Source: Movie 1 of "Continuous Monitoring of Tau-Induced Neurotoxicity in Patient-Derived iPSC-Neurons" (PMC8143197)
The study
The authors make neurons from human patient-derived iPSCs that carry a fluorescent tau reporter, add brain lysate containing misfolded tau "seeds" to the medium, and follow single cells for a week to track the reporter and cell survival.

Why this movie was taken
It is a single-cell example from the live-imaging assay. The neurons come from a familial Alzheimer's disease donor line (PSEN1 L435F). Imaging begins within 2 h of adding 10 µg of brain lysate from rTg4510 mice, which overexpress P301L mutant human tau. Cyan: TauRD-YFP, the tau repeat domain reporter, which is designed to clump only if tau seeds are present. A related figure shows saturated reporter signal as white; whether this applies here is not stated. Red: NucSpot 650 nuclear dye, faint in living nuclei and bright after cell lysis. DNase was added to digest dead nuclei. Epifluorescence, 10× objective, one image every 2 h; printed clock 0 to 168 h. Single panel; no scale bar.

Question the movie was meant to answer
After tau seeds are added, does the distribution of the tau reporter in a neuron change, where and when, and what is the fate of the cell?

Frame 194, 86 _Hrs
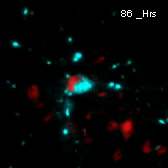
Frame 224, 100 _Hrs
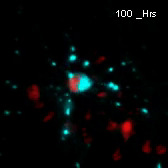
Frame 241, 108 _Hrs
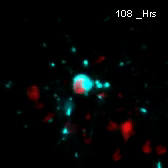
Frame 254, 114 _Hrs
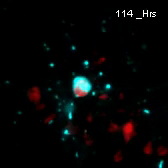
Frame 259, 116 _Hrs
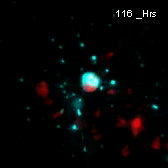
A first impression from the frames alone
A diffuse, teardrop-shaped TauRD-YFP body appears around the rod and brightens for days. Frames: a faint haze surrounds the rod by about 86 h, becomes a rounded body by 104 to 116 h, and is a clear teardrop from 124 to 168 h, seemingly brighter and larger with time, with the rod at its lower pole, a small punctum near the other end, and no strong NucSpot. The notes mention only that the rod's soma-side half turned diffuse. Inference: reporter is accumulating in smooth form, apparently in an intact compartment, after the nearby neuron has been scored lysed. It could be a third neuron's soma, a sealed neurite swelling, or an unlabelled cell that took up reporter. The notes do not explain it, and it matters for which cells are alive here.

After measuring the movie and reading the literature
A tau-reporter bulge brightens beside a dying neuron
In one field, a smooth tau-reporter bulge around a tau clump brightened by about 50-60% over three days after the neighbouring cell body showed its death signal, while 10 other reporter spots did not, but the movie cannot show whether the bulge is a surviving stump of that cell or part of another cell.

This rests on one body in one field, and the tests that would show a living, sealed compartment cannot be run on these files.

Two neurons lie close together. The upper one has a cone-shaped process pointing to the lower one, among finer processes. A short rod forms in that process at about 32-36 h. The lower neuron, already round, fades to a punctum with a faint red ghost.

The reported body is real: 7-9 px wide where the rod's lower part and nearby punctum are about 4 px. It does not begin at 86 h. Diffuse signal surrounds the rod from about 36-66 h, as Figure 3D also shows. At 76-86 h, as NucSpot brightens in the soma, the rod's soma-side half disperses, leaving haze above a narrow rod.

The brightening is supported. With the rod removed, diffuse signal rises 51% from 88-100 h to 154-166 h. A less clipped display of the same cell in Movie 3 gives 60%, with the total up 37%. After 122 h, both peaks within the body rise 12-13%, while 0 of 10 other YFP spots rise more than 5% and the soma falls 7%.

Several measurements limit this. Growth starts from a dip: the Movie 1 region total at the end is below its 74-82 h value, and opened signal at 60-70 h was already similar to that at 126-136 h. Only the left flank brightens, so enlargement is weak. Lack of red means little, as living somata are nearly red-free too.

I favour a swollen remnant of the neuron's own process (about 45%), from its position, early rod, small size and lack of a nuclear hole. Sustained gain in a severed stump is awkward, so a third neuron or its process (28%) and a local height change (16%) stay open. Glial uptake is unlikely because the authors state glia are absent.

Figure 3's hours look like image numbers, which would place the marked death at 122 h, although the nucleus is strongly red at 76 h; growth continues after both.

There is no independent repeat. One Movie 3 tile has a red-free ovoid beside a lysed nucleus, but it dims.

All six main figures were viewed. Figure 3D-F shows the body without an arrow. The nearest process known, focal dendritic swelling in injury (PMC11816953), lacks tau and days of gain. What is new is one measured time course, not a mechanism.

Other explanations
1. Small or partly hidden third neuron, or a process of one (about 28%). For: net gain is expected of a living expressing cell; dim processes and blobs cross here at 0-30 h. Against: small, no nuclear hole, no separate soma seen. Its living nucleus would be too dim to test.
2. Local optical change, such as the body rising into focus or rounding in z (about 16%). For: one-sided widening, no z-stack. Against: no gain in 10 of 10 other YFP spots; the left edge slope falls (0.225 to 0.131) and the right changes little (0.192 to 0.211), so there is no clear sharpening. A z change of this body alone is not excluded. Display clipping is unlikely to be the cause: the less-clipped rendering agrees.
3. Rod disassembly into haze (about 7%). For: dispersal at 76-86 h. In Movie 1 the final total does not exceed that at 74-82 h, so redistribution is not excluded over the whole period. Against: total rises from 88 h, and the rod region rises 12% after 122 h.
4. Uptake by a phagocyte (about 2%). Against: the authors state glia are absent; the body stays in place.
5. Joint remnant with the lower neuron, whose red ghost lies just below (about 2%).

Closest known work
PMC8143197 (opened; source): the same body is visible in Figure 3D-F; left as new is only its measured course after the NucSpot rise.
PMC11816953 (opened; nearest process known): smooth focal dendritic swellings in EGFP-labelled rat neurons during NMDA toxicity, starting at about 4 min and persisting to the end of a 10-min treatment. Same: focal swelling of a process in an injured neuron. Differs: no tau, no soma lysis, no days-long gain.
PMC6161320 (opened): microglia engulf living neurons with tau filaments; bears on uptake, but these cultures lack glia.
PMC12502544 (search opening only, not opened): long-lasting dendritic beading after seizure-like activity.
Eight searches, covering titles and abstracts only, gave no report of a process remnant gaining diffuse tau reporter for days; absence from them is weak evidence.

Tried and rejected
Rod blur in plane: rejected by width. Global gain or bleaching change: rejected by flat debris and 0 of 10 other YFP spots rising over 5%. Onset at 86 h: rejected. No red as proof of life: rejected. Clear enlargement: weakened, since only the left flank rises. Growth only before the marked death: rejected, it continues after 122 h. Tile screen mostly found whole neurons converting. First template match was invalid (scores above 1), replaced by direct correlation. Mid-period automated FWHM invalid.

